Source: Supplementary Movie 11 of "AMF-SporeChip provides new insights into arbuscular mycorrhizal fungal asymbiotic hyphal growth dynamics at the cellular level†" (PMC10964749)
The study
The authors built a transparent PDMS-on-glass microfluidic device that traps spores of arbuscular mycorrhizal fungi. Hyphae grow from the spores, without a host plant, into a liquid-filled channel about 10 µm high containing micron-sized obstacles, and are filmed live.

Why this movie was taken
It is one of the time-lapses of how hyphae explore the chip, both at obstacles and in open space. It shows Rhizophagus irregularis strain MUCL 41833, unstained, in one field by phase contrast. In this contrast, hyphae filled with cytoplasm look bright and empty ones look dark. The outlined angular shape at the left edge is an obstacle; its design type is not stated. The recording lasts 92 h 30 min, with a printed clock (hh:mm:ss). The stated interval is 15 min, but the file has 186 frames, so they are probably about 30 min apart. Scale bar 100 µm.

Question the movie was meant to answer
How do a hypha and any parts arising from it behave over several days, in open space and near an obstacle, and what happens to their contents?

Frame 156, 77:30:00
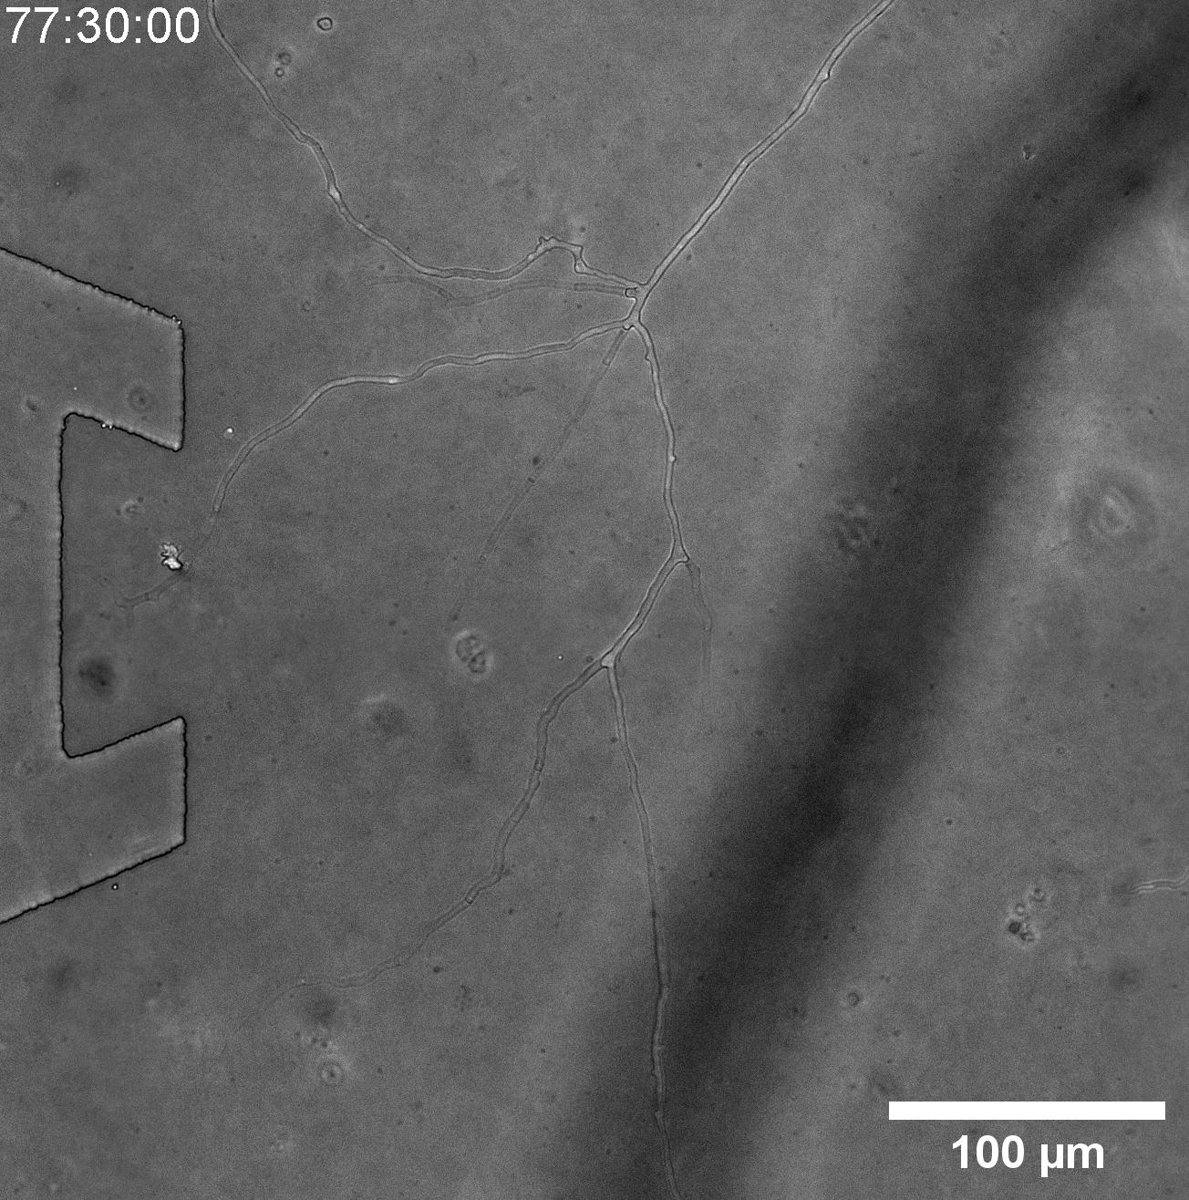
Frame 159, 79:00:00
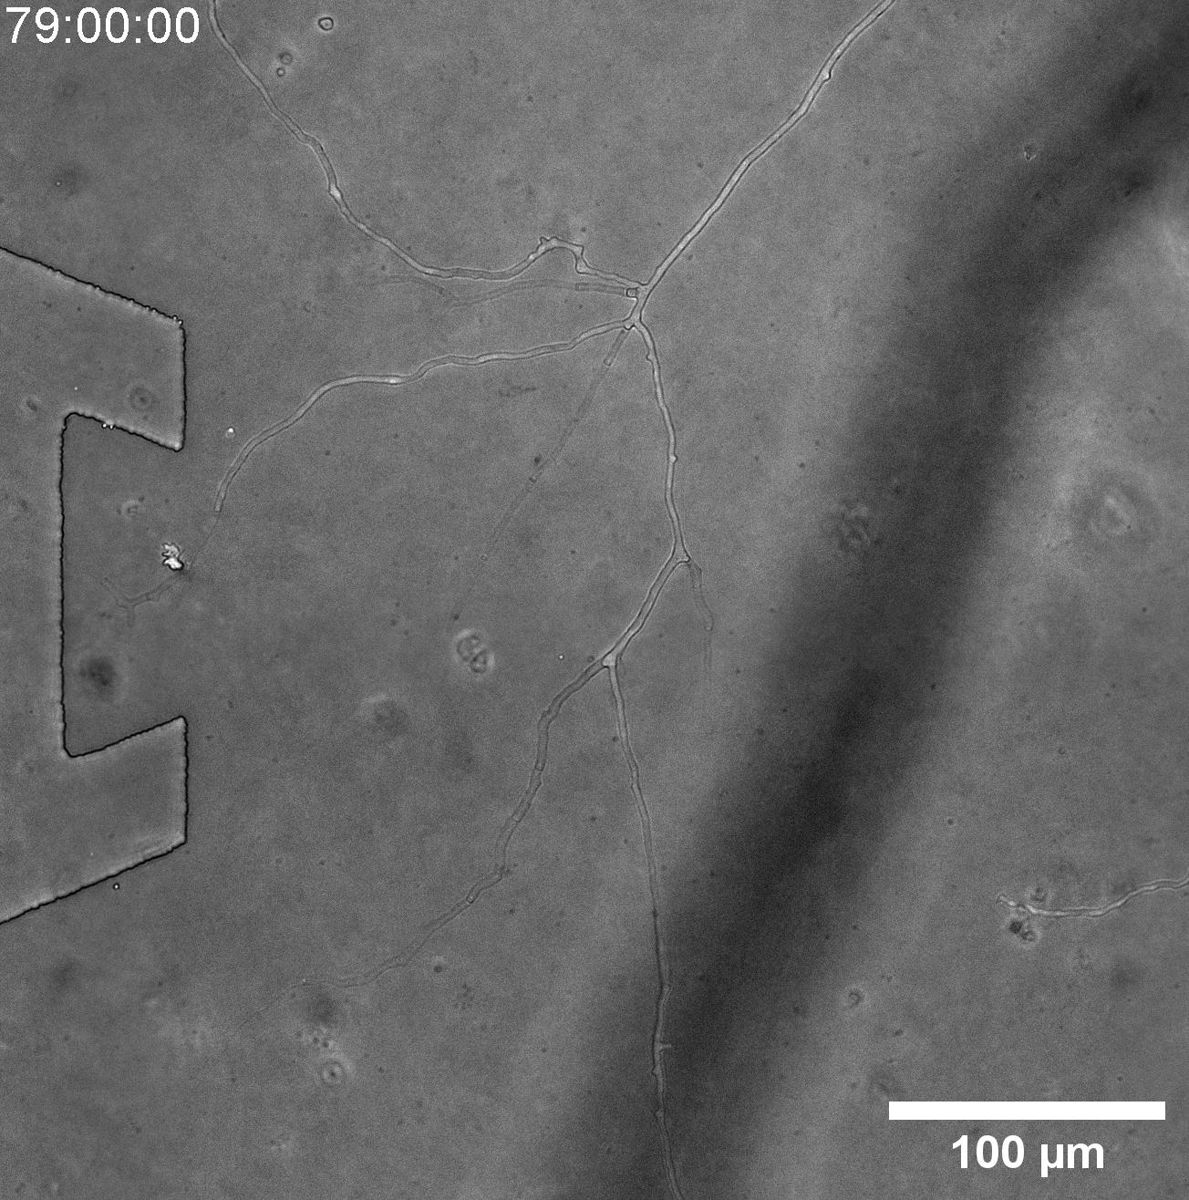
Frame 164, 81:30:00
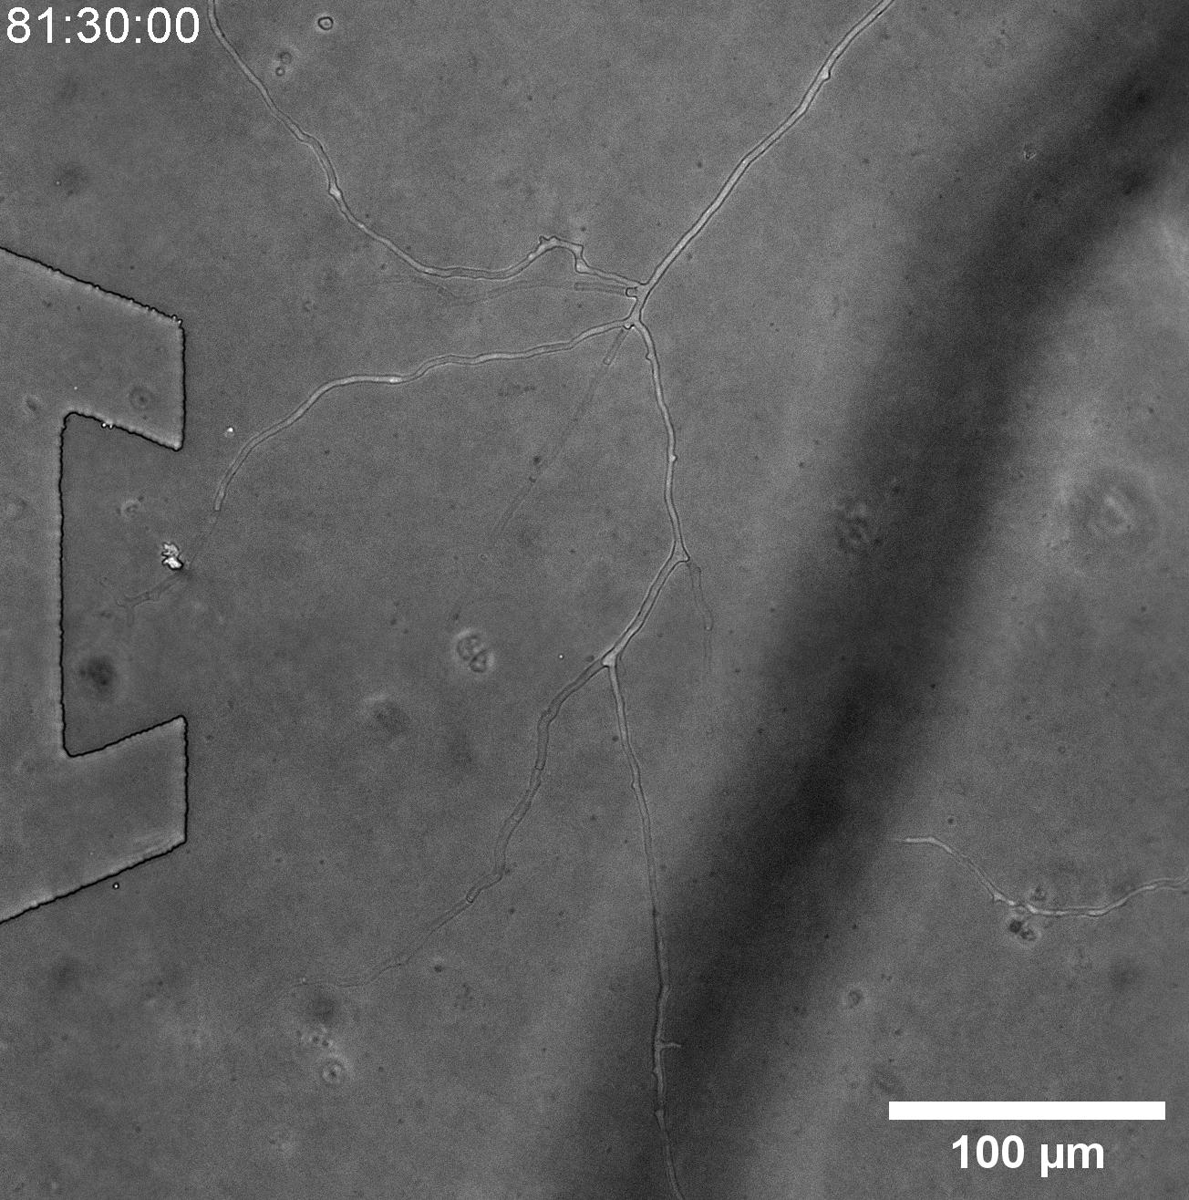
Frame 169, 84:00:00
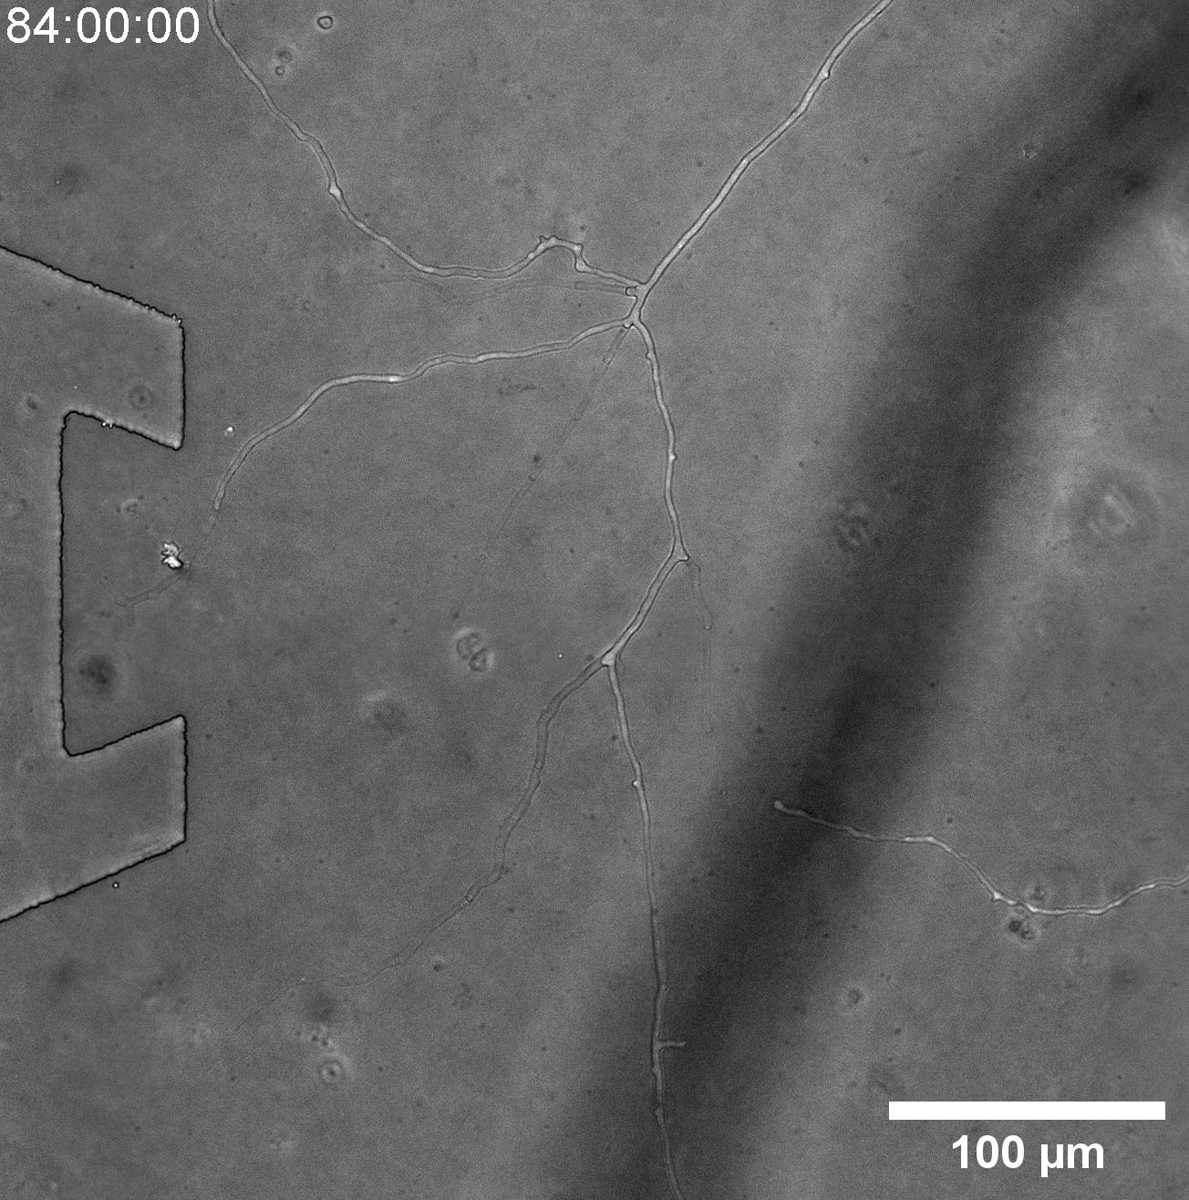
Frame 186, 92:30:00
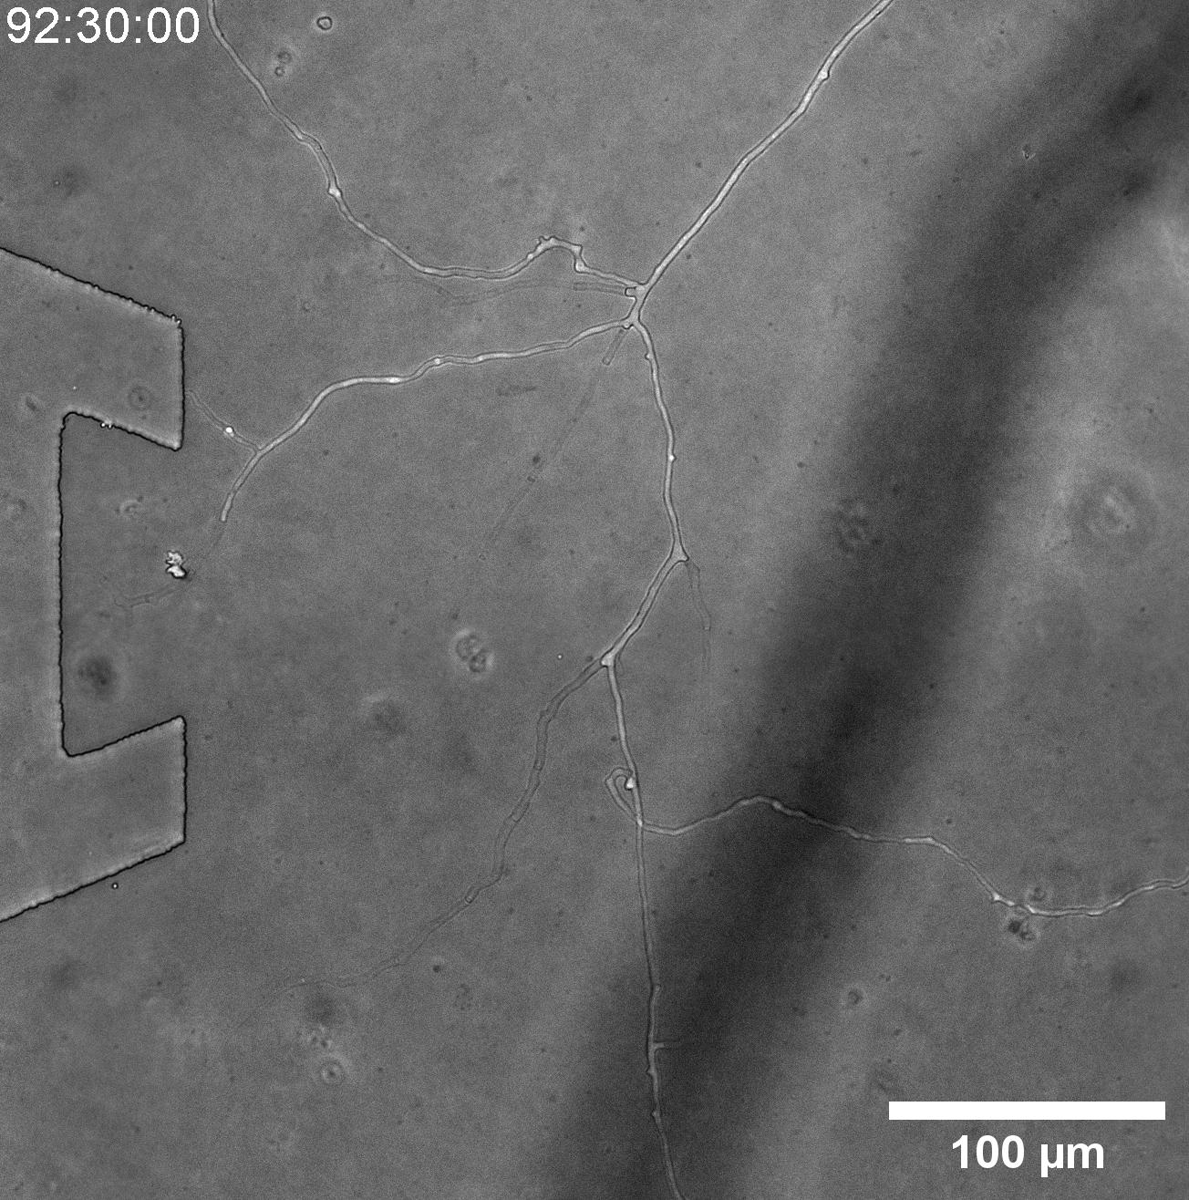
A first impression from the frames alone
The newcomer crosses the distal branch, then doubles back in a tight hook and ends on it. Seen: the tip reached and crossed the branch by 85:30, nudged it by about 3 µm, hooked back by 86:00, and kept this shape to the end without growing on. Other free tips in this field rarely turned so sharply and usually either kept going or emptied; this one stopped but stayed filled. Inference: overshoot followed by return to one site suggests targeted homing before anastomosis, perhaps self-fusion if the newcomer belongs to the same colony. Thigmotropic curling around the crossed hypha is also possible. No open connection is resolved.

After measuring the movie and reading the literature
Growing fungal tip hooks back onto waiting bud
In the one encounter filmed, a growing fungal thread crossed another thread, curled back within about an hour and stopped at a small bright bud already present on that thread's far side; whether the two joined inside could not be seen.

What cannot be settled comes first. This is one encounter, with no inert-fibre control and no view of a pore, so neither chemical attraction nor fusion is tested, and both threads start outside the field.

The reported event is real. Between 85:00 and 85:30 the newcomer crosses the distal branch and pushes it about 2.6-2.8 µm sideways, well above drift. By 86:00-86:30 it has curled back on the far side. It shows no more growth for 6 h and stays filled.

The first reader missed what it ends on: a bright bud on the crossed branch, 15 µm proximal to the crossing and facing away from the newcomer. The bud was clearly there before contact, reaching 3.4 µm² at 85:00. It is the strongest of 11 new bright spots along 891 µm of resident hyphae.

Was the tip guided to it? Hook shape alone does not show this: another hypha here turns 129° against 153° for the hook, and Movie 7 has a J-hook with no target. I replayed path segments of five traced hyphae from the crossing point. They came as close to the bud in 9 of 2644 cases with the heading before crossing, but in 201 of 2644 with the heading just after it. The tip was therefore unlikely to arrive by its earlier course, but once it had turned at the crossing, chance is a serious rival. Headings also tell against long-range homing: the tip first veered away from the bud and, after crossing, aimed about 30° wide. Short-range guidance at or after contact is the better reading, at about 60%. The hook stands up to 8 µm off the branch, so it did not hug the wall.

Did the newcomer induce the bud? This is open. In a fixed-box measure this bud and a second one 95 µm away both rise at about 78-80 h, just after the newcomer enters, although by eye the second seems slightly earlier. The branch was refilling at that time, which could explain both.

In the paper's other movies, none of five repeats the event. Tips end on hyphae in Movies 7 and 9 and on a germination site in Movie 8. The paper describes directed anastomosis and says it occurs in this strain, but Figs 5-8, the movie descriptions and the supplementary text do not show or mention this encounter. Its Fig. 5d is the nearest known result. What is left as new is a single crossing-and-return to a lateral bud. The deciding test is many crossings of budded and unbudded hyphae, with inert fibres as control, plus wall stain and z-stacks.

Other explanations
(1) Contact-induced (thigmotropic) turning, with the bud met incidentally: about 20%. For: most of the turn follows contact. Against: the hook stands up to 8 µm off the wall and stops at the bud; but a loose curl would also do so, and no inert-fibre control exists. (2) Undirected curl by chance: about 20%. For: 7.6% once the post-crossing heading is taken, a 129° turn on another hypha here, an untargeted J-hook in Movie 7 of strain 43194. Against: 0.3% from the heading before crossing. (3) The newcomer induced the bud (concerns bud origin, compatible with the above): about 30%, not excluded. For: in the fixed-box measure bud 1 and a second bud 95 µm away both rise only at about frames 157-161, after the newcomer entered at 155-156, and bud 1 brightens sharply at 168 (62 µm). Against: it faces away; the second bud looks like a stub by eye at about 153-156, but the box does not confirm that; the branch was refilling (signal 17 to 34) and other new bright spots arose elsewhere on the resident hyphae. (4) Drift, focus or splice: excluded for frames 150-186. (5) Hyphae passing at different heights: possible at the crossing and not resolvable; it does not explain the end at the bud.

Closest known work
Nearest: PMC10964749 itself (opened), Fig. 5d/Movie 8, a hypha ending on an emerging germination site. Same: a tip ends on a new outgrowth. Different, and left as new: the tip crosses an intact hypha and curls back to a lateral bud on its far side, in MUCL 41833 (one event). PMC12712441 (opened, passages): review of AM hyphal interactions; no peg or return in passages read. PMC9938072 (opened, passages): anastomosis in MUCL 41833, discusses mutual growth by diffusible signals; no such event in passages read. PMC13075794 (opened, passages): Neurospora hyphal branches attract and fuse, some branches fusion-competent; other phylum. PMC3068686 (opened; no match for peg or homing). PMC11882455 (listed by search, not opened). Tip-to-peg fusion in other fungi is recalled textbook knowledge, not checked.

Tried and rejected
Automatic tip tracking failed from frame 162; hand-read positions used instead. Hook sharpness as evidence of homing rejected (129° bend, untargeted J-hook). Profile through the join did not resolve a pore. My earlier claim that the second bud began before the newcomer arrived is withdrawn: the fixed-box measure puts the rise of both buds after entry. My earlier 'hook 10 µm off the wall' corrected to 8.0 µm. Bud area after frame 173 is not used as bud growth, because it may include the tip. Long-range straight homing is not supported by the headings.

